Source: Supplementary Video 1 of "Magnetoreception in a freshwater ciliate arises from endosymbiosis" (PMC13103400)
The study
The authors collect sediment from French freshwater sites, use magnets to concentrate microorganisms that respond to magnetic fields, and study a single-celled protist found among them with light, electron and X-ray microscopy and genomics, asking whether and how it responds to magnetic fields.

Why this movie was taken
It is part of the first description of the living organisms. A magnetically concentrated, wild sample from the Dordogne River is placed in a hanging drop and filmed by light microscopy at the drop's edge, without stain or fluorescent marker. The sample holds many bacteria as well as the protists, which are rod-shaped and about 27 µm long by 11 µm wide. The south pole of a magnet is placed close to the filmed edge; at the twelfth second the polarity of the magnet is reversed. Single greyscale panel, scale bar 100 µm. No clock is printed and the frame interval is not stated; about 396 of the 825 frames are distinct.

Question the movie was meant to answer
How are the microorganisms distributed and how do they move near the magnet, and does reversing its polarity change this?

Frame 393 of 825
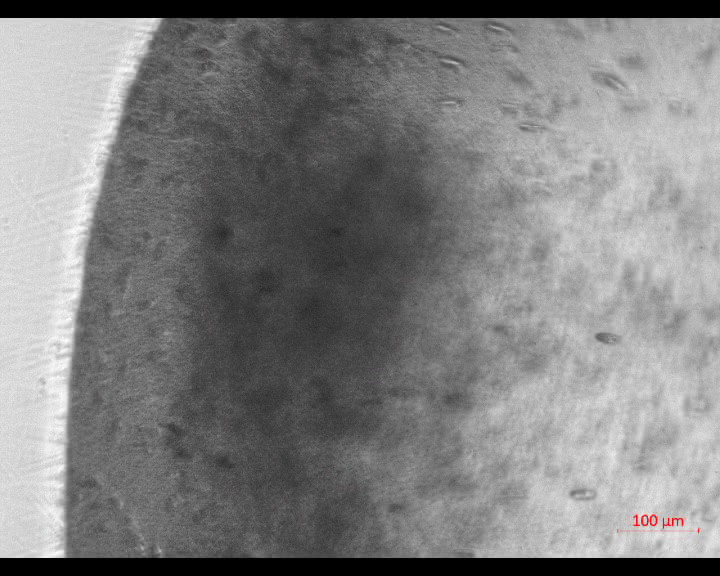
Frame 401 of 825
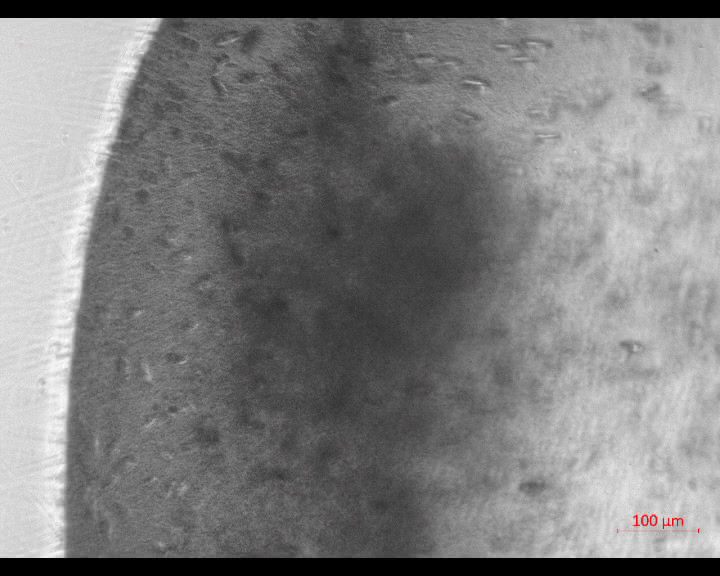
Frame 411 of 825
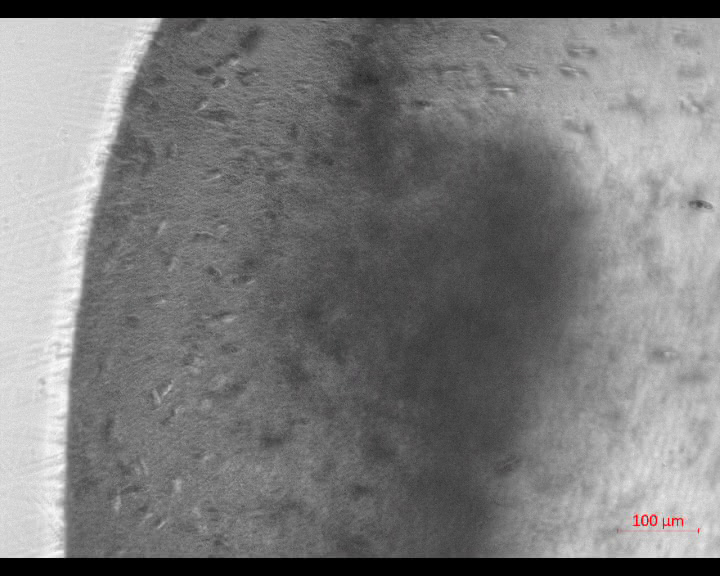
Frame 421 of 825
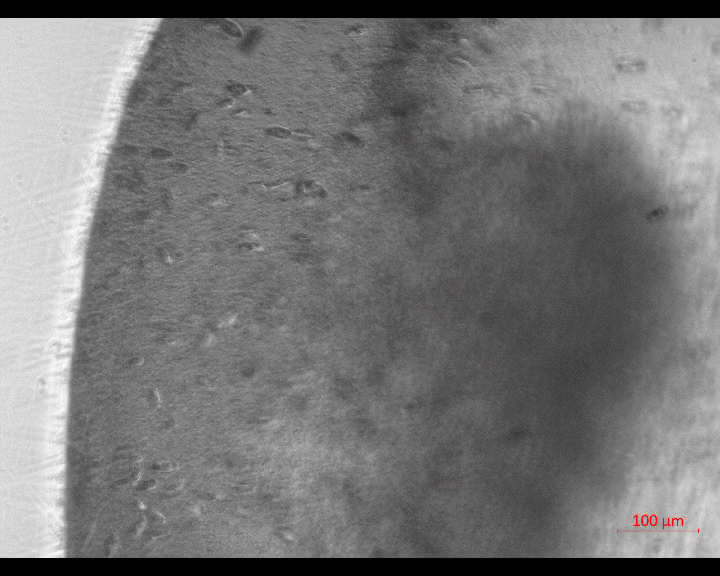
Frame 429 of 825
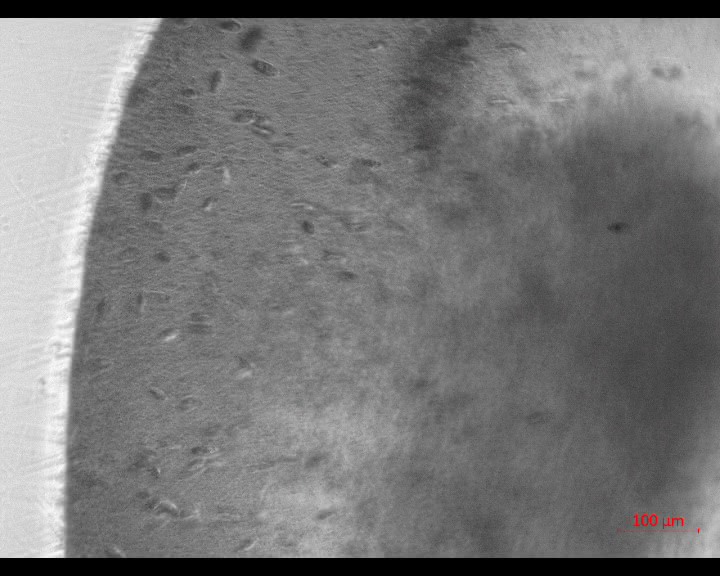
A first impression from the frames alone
A hidden cohort of protists beside or inside the packed bacteria leaves only after the bacteria have gone. Seen: as the dark band pulls off the meniscus, many protist-sized cells become distinct behind it, in mixed orientations, some 75-100 frames after their companions turned. From about 437 to 465 many then align and leave at speeds like the first leaders. Inference: these cells are probably not weak swimmers. Bacterial stirring or crowding may have kept them from holding a heading, or they may have been grazing or attached and so behaviourally uncoupled from the field. Late release would mean the bacteria, or feeding on them, override magnetic steering.

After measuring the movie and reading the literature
Stragglers at the drop's edge turn late
After the magnet was flipped, 14 of 24 large magnetic swimmers tracked near the drop's edge were seen lingering or turning after most had left (10 then swam off, 4 did not while followed), but whether the packed bacteria held them back is untested, and edge cells in a second, clearer drop were jumbled without any flip.

The key test, whether protists still lag without bacteria, cannot be run on these movies, and two measurements speak against the bacteria being the cause. Cells travelled out inside the band, and headings became mixed again at frames 473-497, after the band had gone (order 0.12-0.25; sparse cells, fixed debris not excluded).

What is seen is a set of late, vigorous cells. Open-water protists reverse by about 317 and are at full speed by 335. The bacterial band clears the strip near the meniscus by about 405-411. Behind it, protist-sized blobs rise from none (347-363) to 15-18 (405-429). Their headings are random at 401 (order 0.09) and largely aligned at 437 (0.54), whereas cells further in had reached 0.55 by 329. Of 24 strip tracks, 20 ran outward, median onset 435. Only 10 of the 20 were watched for at least 10 frames before running; the other 10 were already running within 4 frames of detection, and four never ran while followed. So lingering was seen in 14 of 24. Two of 20 runs began before their spot cleared. Ten strip cells with a measurable speed were faster than 22 leaders (4.35 against 2.85 px/frame), so those ten are not weak swimmers.

What is untested is why. Most runs follow clearing by 23.5-39 frames, which bacterial release would predict, but clearing is almost simultaneous along the edge, so it cannot be told from elapsed time. Two watched cells waited 86 and 94 frames after clearing. I favour the ordinary reading: cells near a drop's edge start in disarray and need time to realign. The belt beside the band was disordered before the flip and turned later than far cells. In Video 4, with a constant field and no opaque band, edge order is 0.23 against about 0.5 inside. Video 2 does not repeat this: its dense zone is ordered, which counts against both a general edge disorder and bacterial override. Some cells may also be entering focus. Feeding and attachment have no direct support.

The source paper describes back-and-forth edge motion but, in what was read, no lag. The nearest result is edge crowding that hinders escape of magnetotactic colonies. What remains new is a measured lag in a ciliate, in one drop and one flip. That is modest; a flip after diluting the bacteria would decide.

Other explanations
1. Bacterial stirring or jamming holds up magnetic turning (about 15%). For: lag after clearing; some cells lag while the band passes. Against: blobs also travel out in the band; 2 of 20 runs began before clearing; watched lags spread over 14-94 frames; disorder returns after the band has gone; Video 2's dense zone is ordered (protists and bacteria not separated). Clearing is nearly simultaneous along the edge (405-411 at 80-120 px), so it cannot be separated from time since the flip. 
2. Grazing or attachment (about 5%). For: 0.5 µm mouth, small bacterial prey inferred in the paper. Against: no feeding or attachment resolved; watched cells rotate and drift. 
3. Cells entering focus or view (about 12% as the main cause; a likely contributor). For: rising counts, blur, and 10 of 20 runs already under way within 4 frames of detection. Against: 10 cells watched for 10-44 frames before running. 
4. Field still changing until about 425 (about 3%). Against: bacterial texture in the top and middle strip lay along its final axis by 389-405; the lower strip is too weakly ordered and axis does not give polarity. 
5. Weaker magnetic moment or intrinsic variation (about 5%): untested. Weak swimming is disfavoured for the 10 strip cells with a speed.

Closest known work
Nearest: PMC11480751 (passages opened). Multicellular magnetotactic prokaryotes make back-and-forth jumps at an air-water edge, and in simulation thicker packing lowers the share of jumps that get clear (about 40% with eight layers, 69% with two). Same: edge shuttling and crowding that hinders departure. Differs: prokaryote colonies, no flip in the passages read, no mixed bacteria. Left as new: a measured lag and realignment of a magnetotactic ciliate after a flip in a bacteria-rich drop. PMC13103400 (source, opened): ping-pong motion, no lag. PMC12440351 (passages opened): wall scattering and finite realignment time in magnetotactic consortia in pores. PMC7419309 (passages opened): dense magnetotactic bacteria at a wall drive flows; could support stirring, no protists. PMC10464679 (passages opened): Tetrahymena that ate magnetotactic bacteria respond to a magnet; says nothing on feeding overriding steering. Searches 35 and 36 found nothing closer.

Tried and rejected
Seeing inside the opaque band before the flip: no contrast. Run onset against local clearing: rerun per cell; lags are measurable but clearing is nearly simultaneous, so cause cannot be separated. Texture cross-correlation for flow: zero displacement because of a partly static background, so no flow speed taken. Static-object exclusion for the order measure: removed nothing at the threshold used, so fixed debris is not ruled out in the sparse late frames. Order values at 377-389 (0.56 at 82 degrees, 0.26 at 36 degrees) not interpreted: few blobs, band edge in the zone. Two departure pulses: hidden by the band. Video 2 as a turning test: axis mostly stays near -62 to -79 degrees.

